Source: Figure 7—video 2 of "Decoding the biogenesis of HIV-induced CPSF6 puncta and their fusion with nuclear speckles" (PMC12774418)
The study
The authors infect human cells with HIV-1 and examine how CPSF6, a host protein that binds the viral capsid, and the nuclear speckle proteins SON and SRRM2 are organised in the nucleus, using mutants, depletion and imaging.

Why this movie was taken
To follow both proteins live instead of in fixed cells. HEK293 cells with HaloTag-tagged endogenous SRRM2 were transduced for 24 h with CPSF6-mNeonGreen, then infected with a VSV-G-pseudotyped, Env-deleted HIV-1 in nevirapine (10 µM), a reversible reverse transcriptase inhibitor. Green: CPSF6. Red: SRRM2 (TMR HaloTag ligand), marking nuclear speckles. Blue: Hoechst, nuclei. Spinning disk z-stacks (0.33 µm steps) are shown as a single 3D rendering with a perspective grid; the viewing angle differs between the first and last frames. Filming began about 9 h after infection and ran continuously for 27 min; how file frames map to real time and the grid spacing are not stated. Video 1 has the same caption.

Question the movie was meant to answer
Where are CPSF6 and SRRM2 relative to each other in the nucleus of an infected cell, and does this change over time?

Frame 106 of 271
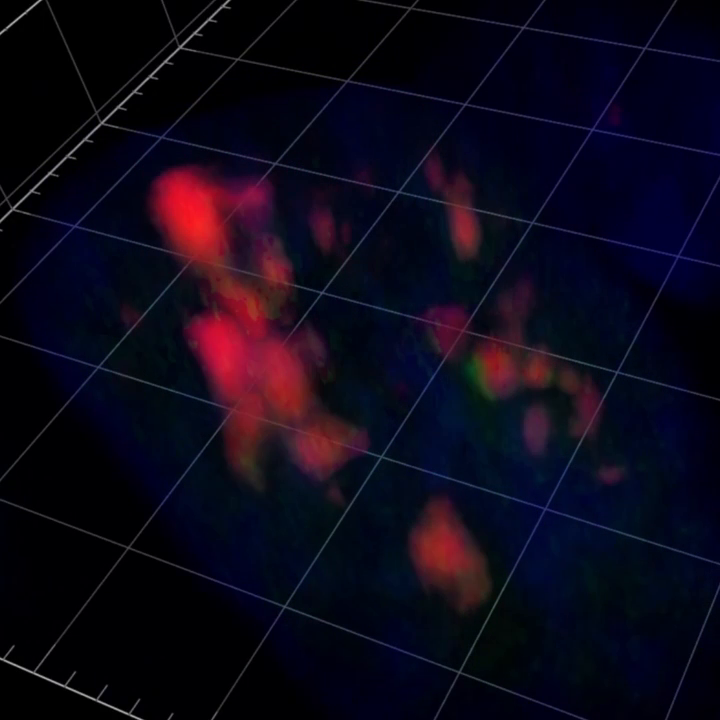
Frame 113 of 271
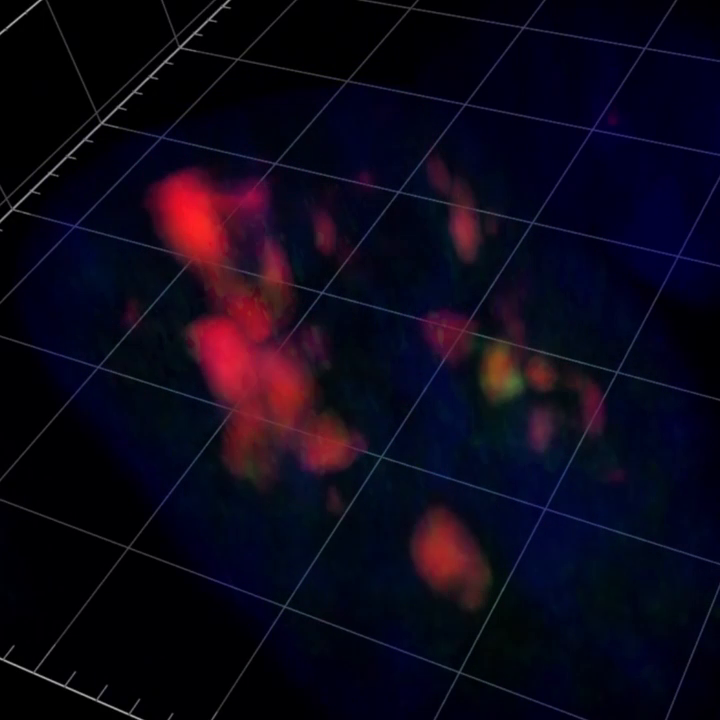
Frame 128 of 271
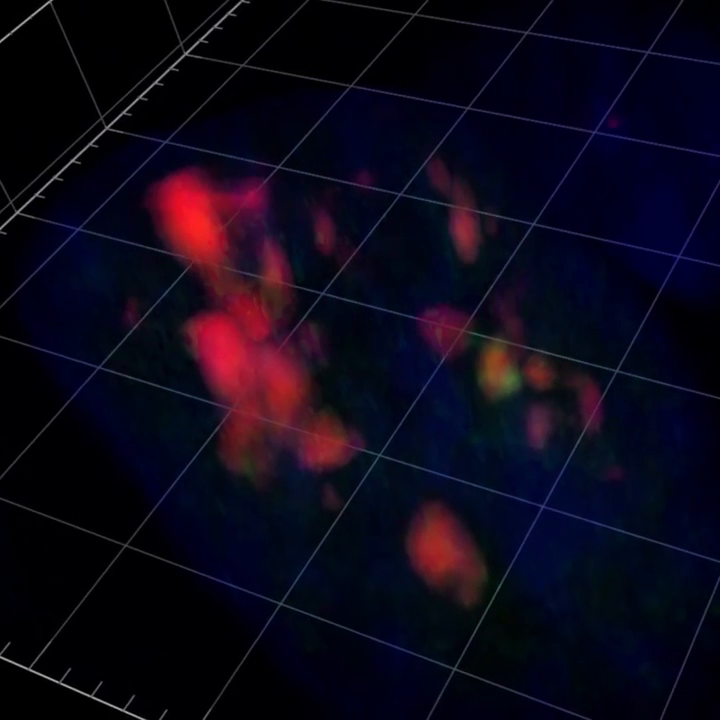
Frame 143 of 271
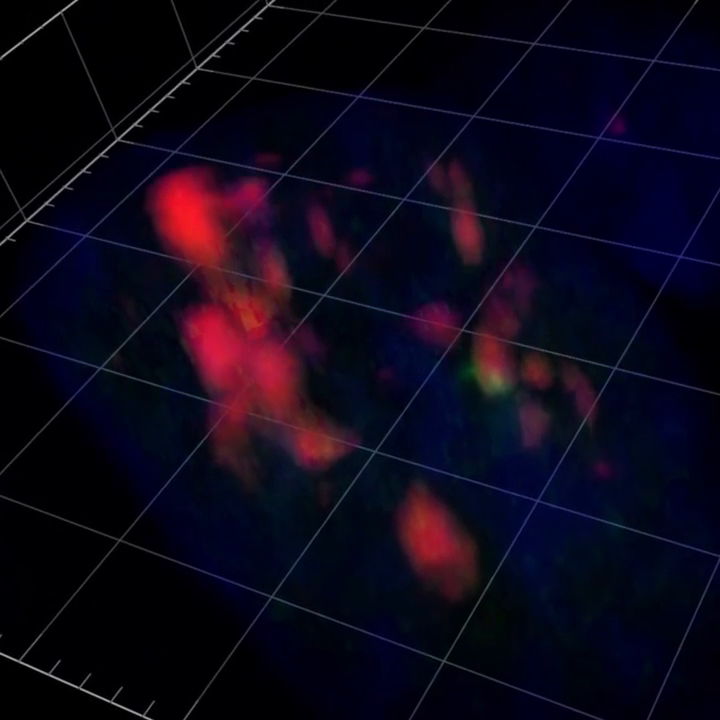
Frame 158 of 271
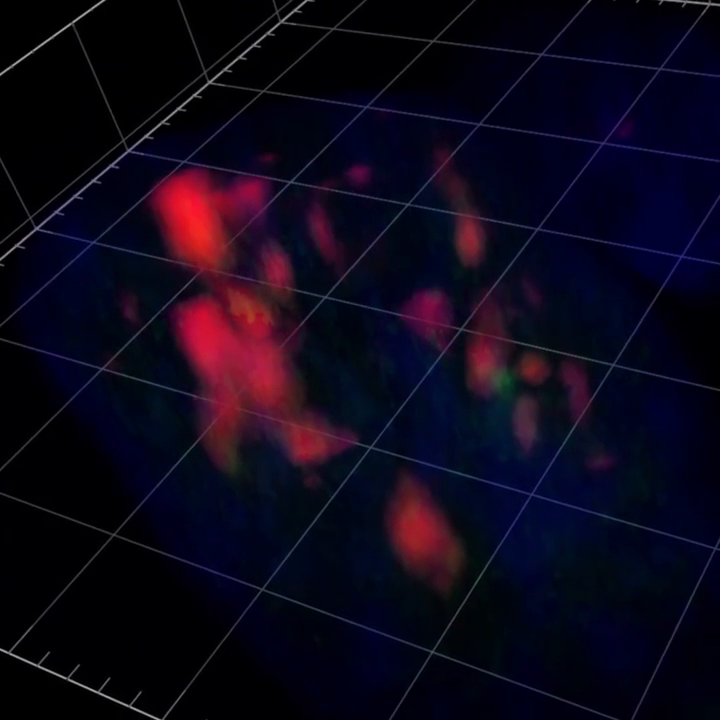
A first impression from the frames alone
CPSF6 repeatedly changes sides on one speckle, and overlaps come apart without lasting fusion. CPSF6 is a crescent on one flank (101-109), overlaps the lobe (113-128), caps its end (132-143), moves to the far flank (147-173), lies over it (178-188), returns as a crescent on the first side (193-203), swaps sides again (209-218 and 224-233), then overlaps almost completely (240-248). Each overlap undoes itself in a later stack. Two miscible liquids would be expected to stay merged. Repeated separation suggests distinct, weakly adhering phases, or a CPSF6 assembly held near the speckle by surrounding chromatin. A position change in almost every stack also means the true motion is faster than the sampling, so the order of positions may be aliased.

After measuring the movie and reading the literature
CPSF6 spot overlaps a speckle, then separates
In one filmed cell, a CPSF6 spot overlapped one nuclear speckle lobe three times as seen in projection and came off it all three times, so this film does not show a lasting fusion, though it cannot tell touching from passing in front.

The paper says that in this movie a CPSF6 focus migrates to a nuclear speckle and finally fuses with it. First, the limits. This is one lobe in one cell, seen as a rendered projection. The 3D distance between the two proteins, the identity of the focus from stack to stack, the channel timing and a chance-overlap null were not tested, and no experiment here tests mixing or adhesion.

The 271 frames contain 18 z-stacks, each replayed while the view slowly rotates. Times in the paper's figure imply about 93.5 s per stack. Twelve stacks cover the period of contact.

After removing grid lines and speckle bleed-through, I measured the focus relative to the lobe. It sits left, overlaps, moves to the lower end, then right, overlaps, goes left, right and far left, overlaps by 83%, splits, and in the last stack lies about 87 pixels away over another red strand. The overlap fraction is 0.07, 0.55, 0.34, 0.05, 0.19, 0.52, 0.33, 0.07, 0.00, 0.83, 0.47, 0.00. Three of three overlaps are undone. Within stacks, where only the camera moves, the offset changes by a median of 0.8 pixel; between stacks by 24; the lobe moves by 7. The observation is confirmed, and the last stack, outside the quoted range, is the clearest separation.

Some measurements speak against a simple reading. The two smallest jumps, 12 and 14 pixels, are about as large as the largest lobe movement, 13. Total green varies 2.3-fold, the focus is dim at frames 219-233 and in two pieces at 249-263, and the final jump is three times the median. Several foci are therefore possible, and so is passing in front of the lobe. Video 1 neither repeats nor contradicts the behaviour: its one trackable focus stays off bright SRRM2.

The interpretation is partly supported. Lack of lasting coalescence in this cell by the end of the film is seen in projection. Weak adhesion, distinct phases and chromatin tethering are untested. The paper's fixed cells show speckle association rising from 61% to 75%, so stable residence later remains likely. Its timelapse figure marks two panels as fused, yet their insets keep red and green parts distinct.

The nearest work I opened reports fusion and fission among CPSF6 bodies and capsid clusters in SRRM2-poor speckle subdomains. What is left as new is a drug-free, repeated, projected separation of a CPSF6 focus from an SRRM2 lobe, in one cell. It is chiefly a caution that this movie does not demonstrate fusion.

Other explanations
1. Projection and axial blur (25%): green passing in front of or behind the lobe. For: one view, elongated objects, no raw stack. Against: contour-following crescents and three overlaps on the same small lobe, but no chance null was run. It would remove the apparent contacts, so it gives no support to fusion either.
2. Several CPSF6 foci brightening and fading, misread as one (20%). For: two pieces at st16, dim st14, 2.3-fold change in total green, 73 px final jump. Against: usually one dominant component. Not excluded.
3. Delay between channels as sole cause (about 5%). Order is not stated. If the focus kept its place on the lobe, a delay could add roughly the lobe's own motion, at most 13 px per interval; 9 of 11 jumps are larger than 14.5 px. Not tested directly.
4. Camera rotation: rejected (median 0.8 px within stacks).
5. Lasting fusion in this cell by the end of the film: not supported, because the last stack is separated in projection. Later fusion, or fusion in other cells, is not excluded.

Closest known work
Nearest: PMC10117160 (opened at matching passages): live CPSF6-mNeonGreen in infected THP-1 at 5-min intervals; HIV-1 MLOs "constantly evolved and performed fusion and fission". Same: reversible joining of CPSF6 bodies. Differs: CPSF6 with CPSF6, no live speckle channel in that passage, full SC35 colocalisation in fixed cells at 3 days.
PMC12811339 (opened): STED, capsid clusters in SRRM2-lacking speckle subdomains; cites SRRM2 and SON as immiscible phases (Zhang et al. 2024, not opened). Differs: fixed, 72 h, inside speckles; exit only described after drug.
PMC7360574 (opened): live viral complexes merging stably; exit from speckles after PF74. Differs: no spontaneous detachment in the passages read.
PMC11125723 (opened): long-lived puncta, stability not imaged live.
PMC9221825 (opened): MEG3 RNA transiently associates with the speckle periphery.
Left as new: only the live, projected, repeated separation of a CPSF6 focus from an SRRM2 lobe without drug, in one cell.

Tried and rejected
Camera rotation as cause (rejected). Channel delay as sole cause (unlikely from lobe motion; not tested directly). Red occluding green to make crescents: peak red stays 131-148 with or without green over it, which argues against green hiding red but does not test red hiding green. Repeat in video 1 (not testable). Phase-correlation shifts of red not used, because camera motion and grid lines contaminate them. No micrometre conversion (grid scale not stated), no 3D reconstruction, no chance-overlap null.

